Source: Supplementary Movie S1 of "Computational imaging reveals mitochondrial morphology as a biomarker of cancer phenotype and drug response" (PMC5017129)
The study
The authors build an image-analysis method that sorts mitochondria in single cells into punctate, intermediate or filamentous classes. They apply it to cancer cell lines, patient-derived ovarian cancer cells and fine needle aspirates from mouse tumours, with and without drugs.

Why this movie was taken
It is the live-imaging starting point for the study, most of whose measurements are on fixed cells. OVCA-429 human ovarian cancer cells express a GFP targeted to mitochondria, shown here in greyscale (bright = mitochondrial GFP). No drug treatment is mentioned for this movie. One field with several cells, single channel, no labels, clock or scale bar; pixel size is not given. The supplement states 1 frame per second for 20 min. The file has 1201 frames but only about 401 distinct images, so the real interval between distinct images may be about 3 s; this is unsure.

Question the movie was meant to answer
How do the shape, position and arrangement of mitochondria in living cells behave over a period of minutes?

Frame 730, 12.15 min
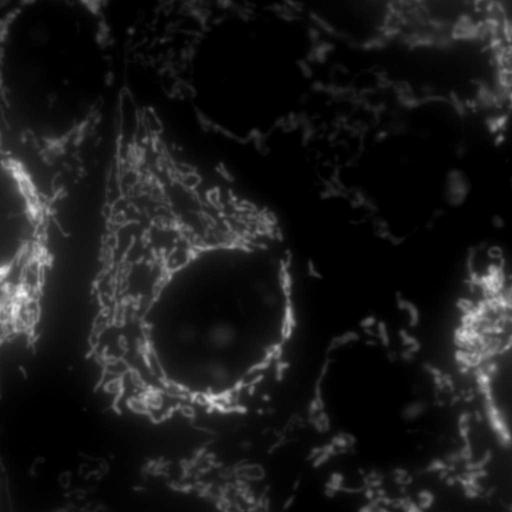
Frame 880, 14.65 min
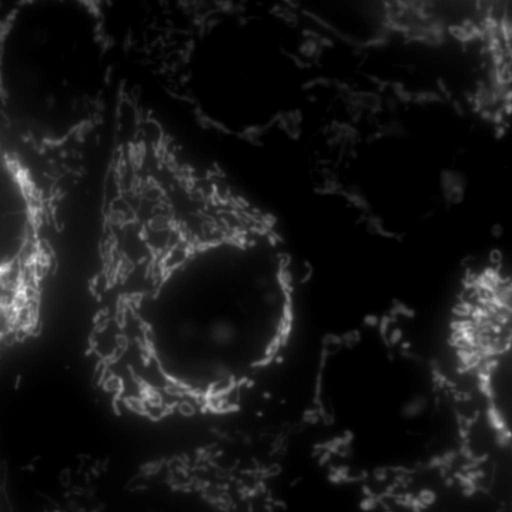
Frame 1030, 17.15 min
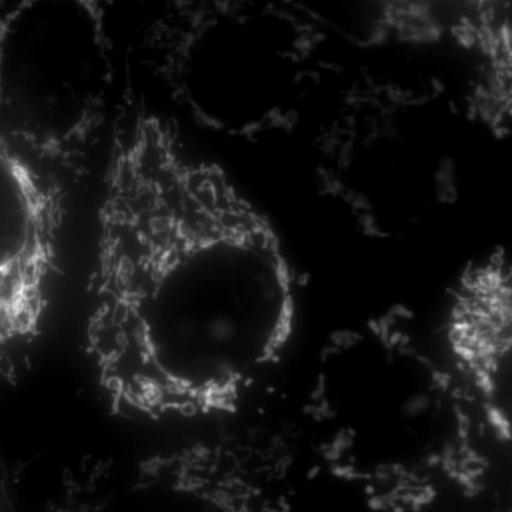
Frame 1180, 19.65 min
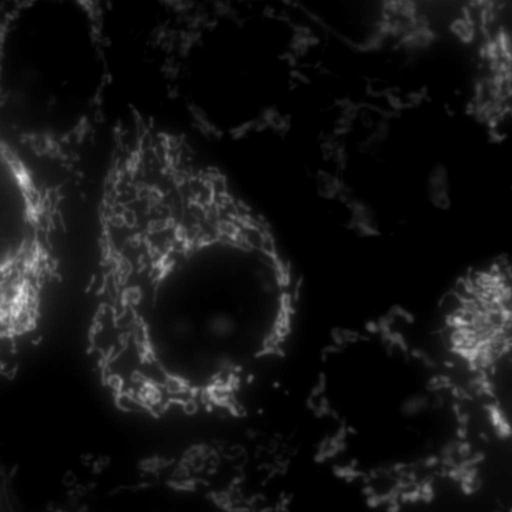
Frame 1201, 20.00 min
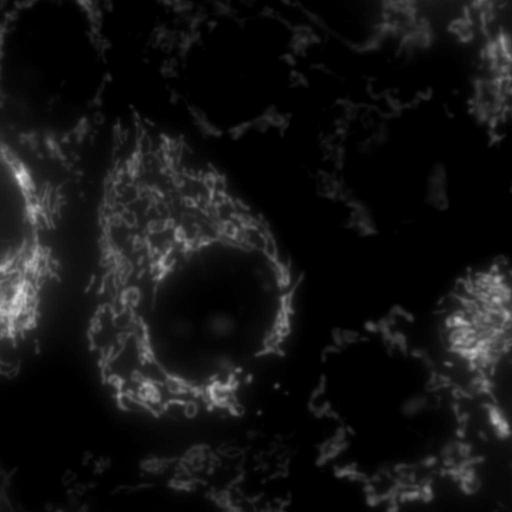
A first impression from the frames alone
A piece of the perinuclear arc appears to change networks: it joins at one site, then parts at another. Seen: the top of the right arc closes on the upper network by about 16.3 min. A waist is then visible lower down the same arc, and this waist, not the old junction, thins and parts by about 19.2 min. The upper part of the arc therefore ends the movie with the upper network instead of with the lower arc. Known: fission and fusion are often paired in cells. Inference: if both events are real, a segment with its matrix was handed from one network to another within about 3 min, so gaps are relocated and not simply healed. Apposition or overlap at the first site would give the same picture.

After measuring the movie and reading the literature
Mitochondrial bundle swaps neighbours beside the nucleus
In one cell, a clump of mitochondria beside the nucleus gained a lasting visible link to the clump above it and, one to two minutes later, lost its last visible link to the clump below, but the movie cannot show whether their contents were ever shared.

What cannot be tested comes first. This is a single-plane movie of one matrix label, with one join-then-part sequence in one arc of one cell and no second movie. Nothing in it can show membrane fusion, matrix transfer or a causal tie. Brightness on the two sides of the join already matched, so mixing would leave no trace.

What is seen is a change of visible neighbours. Mitochondria form an arc beside the nucleus, separated from a larger network above. In coordinates fixed to the nucleus, the original gap lies at -40 degrees and the later break at about -8 degrees, some 45 pixels away. Connection brightness at the first site rises from 0.07 to about 0.5. At the second, one thin strand fades from 0.38 to 0.14 of its surroundings around 19.0 min. Simulated blur of a complete 6-pixel cut gives 0.09-0.18, and this is the only dip below 0.20 in 20 minutes. Focus and repeated frames do not explain it.

Two parts of the first account change. The 16.3 min closure is a brief touch. A clear tubule appears at 18.0-18.1 min, though a low threshold counts the sites as linked from 16.8 min, so the delay is one to two minutes. The waist is also old: it was thin at 8-10 and 12.4-13.4 min, filled in, and thinned again by 17.0 min. The upper junction had been linked on and off at the start and opened near 3.6 min. A third site dimmed and refilled.

Some measurements count against a clean handover. Milder dips at the waist are common (four below 0.25), its contrast recovers slightly by the end, and the upper link weakens to 0.38 by 20 min. The block shifts about 3 pixels around the join, but the gap widens only about 2 and then narrows before the strand is lost, so a pull is unlikely.

The best reading is ordinary remodelling of a bundle whose weak points come and go. I put true fusion above at 0.45, true division below at 0.6 and a real handover at 0.3. In neurons only 1 in 14 contacts fuses, and overlay gives false branches.

The source text passages, supplement text and figures examined do not report the event. Fusion followed by fission into new mitochondria is known and common in HeLa cells. What remains new is one measured example of well-separated sites. Photoactivated matrix GFP in the upper block, with a z-stack, would settle it.

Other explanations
1. Apposition or overlap at the top, no fusion (about 0.5). For: touch-and-part contacts at 16.1-17.6; single plane with out-of-focus light; no brightness step across the join (block/network 0.93-1.00); link weakens by 20 min. Against: from 18.1 min a smooth tubule spans the site and moves with the ring. The flat brightness does not decide, because the two sides already matched.

2. True fusion, then fission elsewhere, handing a segment over (about 0.3). For: lasting tubule above, abrupt loss of a strand below. Against: needs both to be real, and the block is several tubules wide, so only some need have moved. Matrix transfer untested.

3. Tips withdrawing, or the strand leaving focus, instead of fission at the waist (about 0.35). For: old waist; earlier milder dips, 4 at the 0.25 threshold; partial recovery by 20 min. Against: progressive thinning of one strand, sharpness did not fall, depth matches a complete cut in simulation.

4. The join pulls the block and snaps the waist (about 0.1). For: edge shift of about 3 px. Against: the lower edge drifts the same way, the gap widens only from 10.9 to 13.1 px and narrows before the strand is lost; the waist had thinned by 17.0.

5. Same site healing and re-opening: rejected, 32 deg apart after registration.

6. Bleaching or frame artefact: rejected.

Rivals 1-4 overlap and do not sum to 1.

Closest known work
Nearest opened: PMC3359327 (passages). Fusion followed by fission into 'two new' mitochondria in HeLa and MEF; Fu-Fi fraction 0.24 in HeLa; an example fuses at 15 s and divides at 60 s; paired events dominate; checked with photoactivated GFP. Same: join then part on a minute scale. Different: no nuclear-registered site positions in the passages read; isolated mitochondria, not a perinuclear bundle. What is left as new is only the measured 45 px separation of the two sites in one cell of another cell line.

PMC4798454 (opened, abstract only): fission typically follows fusion in neurons; only 1 in 14 contacts fuses, a warning against reading contact as fusion.

PMC9725753 (passages): fission and fusion machineries share ER-marked nodes, with cycles at the same hot spots. The two sites here differ, which is compatible with two nodes; the recurrent waist could be such a spot (inference).

PMC3486901 (passages): network model with tip-to-tip and tip-to-side fusion and fission; from it partner exchange is expected (inference). Warns that overlay in confocal slices gives false branch points.

PMC5056443, PMC10184899, PMC13079940: search results only, not opened.

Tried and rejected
- Nuclear centre from edge fitting wandered; replaced by nucleolus tracking.
- Bottleneck measure is ambiguous at the waist, where neighbouring tubules blur in; replaced by local strand contrast and compared with a blur simulation.
- A single closure time: rejected, it depends on threshold (16.75 to 17.95 min).
- Upper-block intensity share rose slowly from 0.26 to 0.30, no step at the join.
- Brightness equalisation: uninformative.
- Pull hypothesis: weak shift, mostly against.
- Junction minimum angle after 18 min is meaningless once the gap has gone (SD 8.4).
- Coincidence test for the two events: not possible with one pair.
- Searches for the original kiss-and-run and ER-node papers did not return them.

